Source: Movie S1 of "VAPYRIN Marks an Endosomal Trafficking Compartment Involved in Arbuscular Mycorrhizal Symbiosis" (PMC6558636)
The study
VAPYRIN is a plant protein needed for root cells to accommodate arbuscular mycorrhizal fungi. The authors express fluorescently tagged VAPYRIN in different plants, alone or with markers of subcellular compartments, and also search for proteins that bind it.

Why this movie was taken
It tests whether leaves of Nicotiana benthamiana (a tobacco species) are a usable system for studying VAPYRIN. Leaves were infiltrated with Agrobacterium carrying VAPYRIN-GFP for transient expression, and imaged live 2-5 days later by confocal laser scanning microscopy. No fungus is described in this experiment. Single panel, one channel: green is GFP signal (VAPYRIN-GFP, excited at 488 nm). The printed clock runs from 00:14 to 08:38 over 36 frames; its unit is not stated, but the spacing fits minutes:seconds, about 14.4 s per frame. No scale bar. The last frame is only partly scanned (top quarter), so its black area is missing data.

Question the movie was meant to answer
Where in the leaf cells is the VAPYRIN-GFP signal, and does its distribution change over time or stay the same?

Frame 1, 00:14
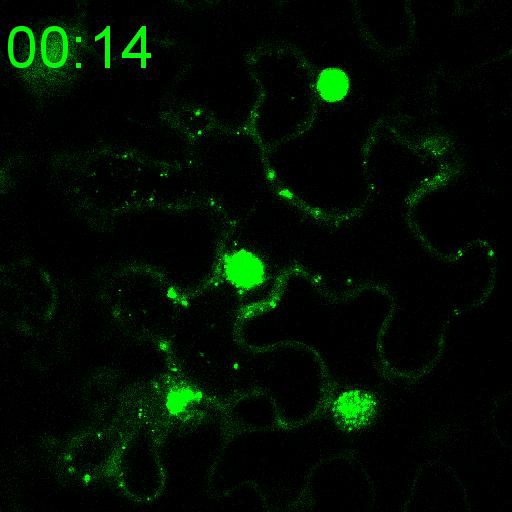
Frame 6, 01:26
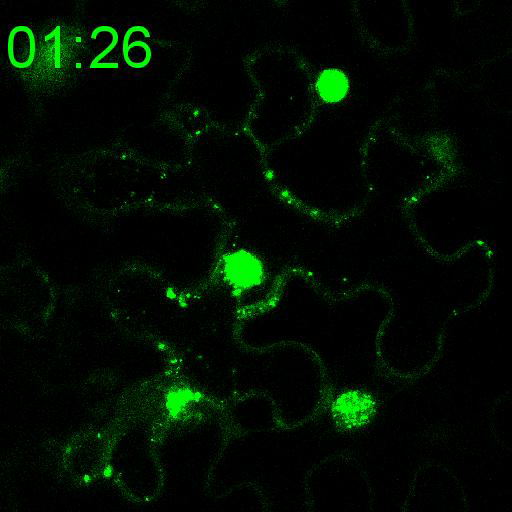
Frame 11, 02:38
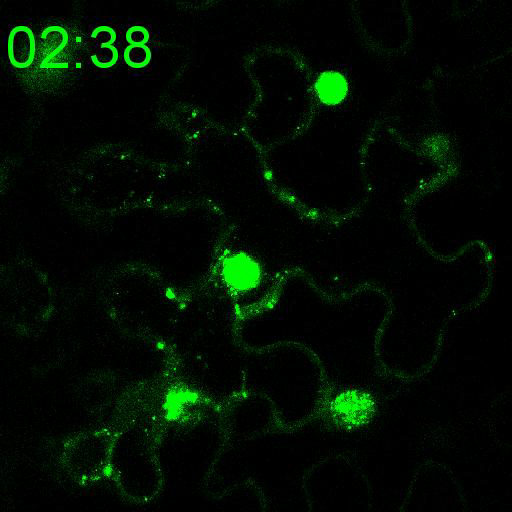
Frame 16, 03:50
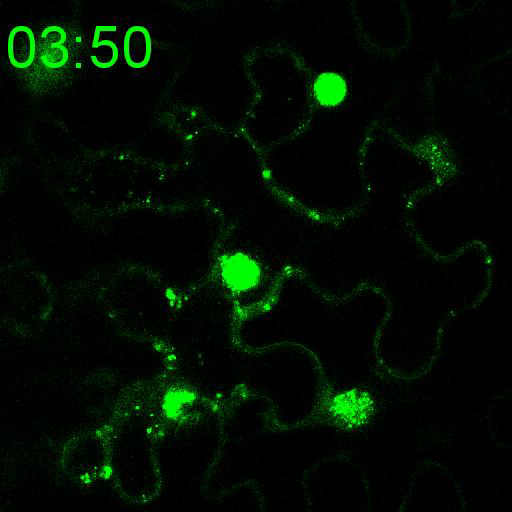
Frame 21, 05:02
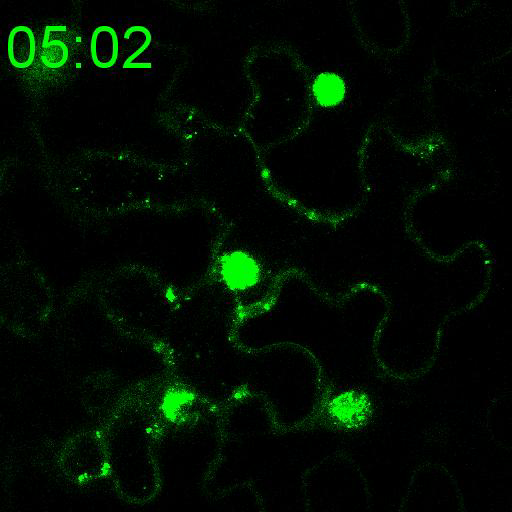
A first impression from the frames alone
The grainy body seems to resolve from a densely filled mosaic into separate granules. Seen: the body has dense, partly merged grains at 00:14. From about 05:45 to 08:24 it looks more like a cluster of discrete granules with dark gaps, while a weak halo around it remains. The notes record rearrangement of the grain but not this apparent change in texture. Inference: if this is a nucleus, VAPYRIN-GFP may be condensing into subnuclear bodies. If it is cytoplasmic, it could be a packed cluster of small compartments. A focal shift, or bleaching that lifts the signal out of saturation, could also reveal gaps that were always there.

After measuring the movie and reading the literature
Grainy body's texture shifts as tissue moves
One bright, grainy, nucleus-sized body in a tobacco leaf cell goes from an uneven bright mass to finer grain spread across its disc over eight minutes, without opening up dark gaps, at about the time that the body moves and other parts of the picture drift in and out of focus.

The cause is untested: no z-stack, nuclear marker or free-GFP nucleus is available, and only one grainy body (1 of 1, in one movie) could be measured.

The body sits in a corner pocket of cytoplasm and is about as wide as the smooth body at the top, which resembles the nuclei labelled in Fig 6. One green channel cannot say whether it is a nucleus or a nucleus covered by Vapyrin-bodies.

Its grain is real: each frame predicts the next at r=0.80-0.93, against 0.28 for a mirrored control. The texture does change. The fine/coarse ratio rises from 0.94 to 1.44, with a break at about frames 22-24. But the body does not open into granules with dark gaps. Dark pixels become fewer, contrast falls slightly, and most bright pixels remain one mass. A stricter threshold does give more pieces late, so part of the first reader's impression stands. Early, the body has a bright upper part and a dim, grainy lower half; later, fine grain covers the disc.

Bleaching is rejected, because signal and clipping hold or rise. Condensation inside a nucleus predicts deeper gaps, and the overall measure goes the other way.

I favour a changed optical section (about 50%). The body moves fast at frames 19-23 as a separate patch fades and a wall band brightens. Evidence against is substantial. The patch correlation (-0.76) becomes +0.30 on first differences, relative speed gives only 0.18, and earlier moderate movement brings little change. Body edge and area, field texture and puncta width are steady. Axial shift or tilt is therefore an inference.

The main rival (about 35%) is true regrouping of packed Vapyrin-bodies. Grains are of the same order as free puncta, though wider; petunia nuclei carry such bodies; the lower-left mass here sheds lumps, and a mass in Movie S4 rearranges, by merging. None of the five other movies has a comparable body, so the change is not replicated.

The source-paper passages and figures I opened do not describe it; supplementary images and Figs 4, 5 and 7 were not viewed. Nearest is the source paper's remark that bodies may aggregate; later Medicago work confirms nuclear and punctate VAPYRIN. What is left is one measured texture change of uncertain cause, so I score it low.

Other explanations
1. Real rearrangement of packed Vapyrin-bodies on or around a nucleus, about 35%. For: grains (median fitted width 3.5-4.0 px) are of the same order as free puncta (2.7 px; rough fits). Petunia nuclei in Fig 1c carry bodies on or around them. The lower-left mass cups a darker round object and sheds lumps late. Movie S4's mass rearranges. Steady edge and area also fit this. Against: single grains could not be followed, grains are wider than free puncta, and change coincides with movement.
2. Condensation into subnuclear bodies, about 8%. For: the body is round and near the size of the smooth top body (radius 18 and 16.6 px), which resembles nuclei in Fig 6a; more pieces at threshold 232 late. Against: gaps become less dark overall and CV falls.
3. Bleaching or release from saturation, about 2%. Against: signal and clipping do not fall. For: raising late frames 1.3x and re-clipping gives an early-like ratio of 0.95, but early frames are not brighter.
4. Compression or global sharpness change, about 5%. For: blurring late frames by 0.8-1.2 px gives early-like ratios (1.06-0.81). Against: field ratio stays 0.56-0.62.

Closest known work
PMC6558636 (source, opened in passages), nearest: VAPYRIN-GFP in mobile bodies and in nuclei, with possible unresolved aggregation. Same protein and leaf system. Left over: the measured texture change in one body.
PMC9445082 (opened in passages): VAPYRIN in nucleus, cytoplasm and puncta in Medicago roots; puncta do not co-localise with known endosomal markers. Different tissue and fusion; no texture change in the passages read.
PMC5095151 (abstract opening only): human PML in subnuclear domains of plant nuclei; different protein.
PMC13392045 (abstract opening only): phytochrome B nuclear condensates; different protein and trigger.

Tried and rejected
First track discarded (replaced). Bleaching and saturation: rejected on mean, clipped fraction and re-clipped gain. Global sharpness: no trend in field ratio, puncta width or edge slope. In-plane rotation up to 60 degrees in 6-degree steps: 0.45 to 0.45 (frames 4-29), 0.33 to 0.43 (frames 4-34, at the search limit), so simple in-plane rotation is not the explanation. Smooth bodies too saturated to be texture controls. Searches on VAPYRIN, subnuclear bodies and perinuclear clustering gave no direct match.

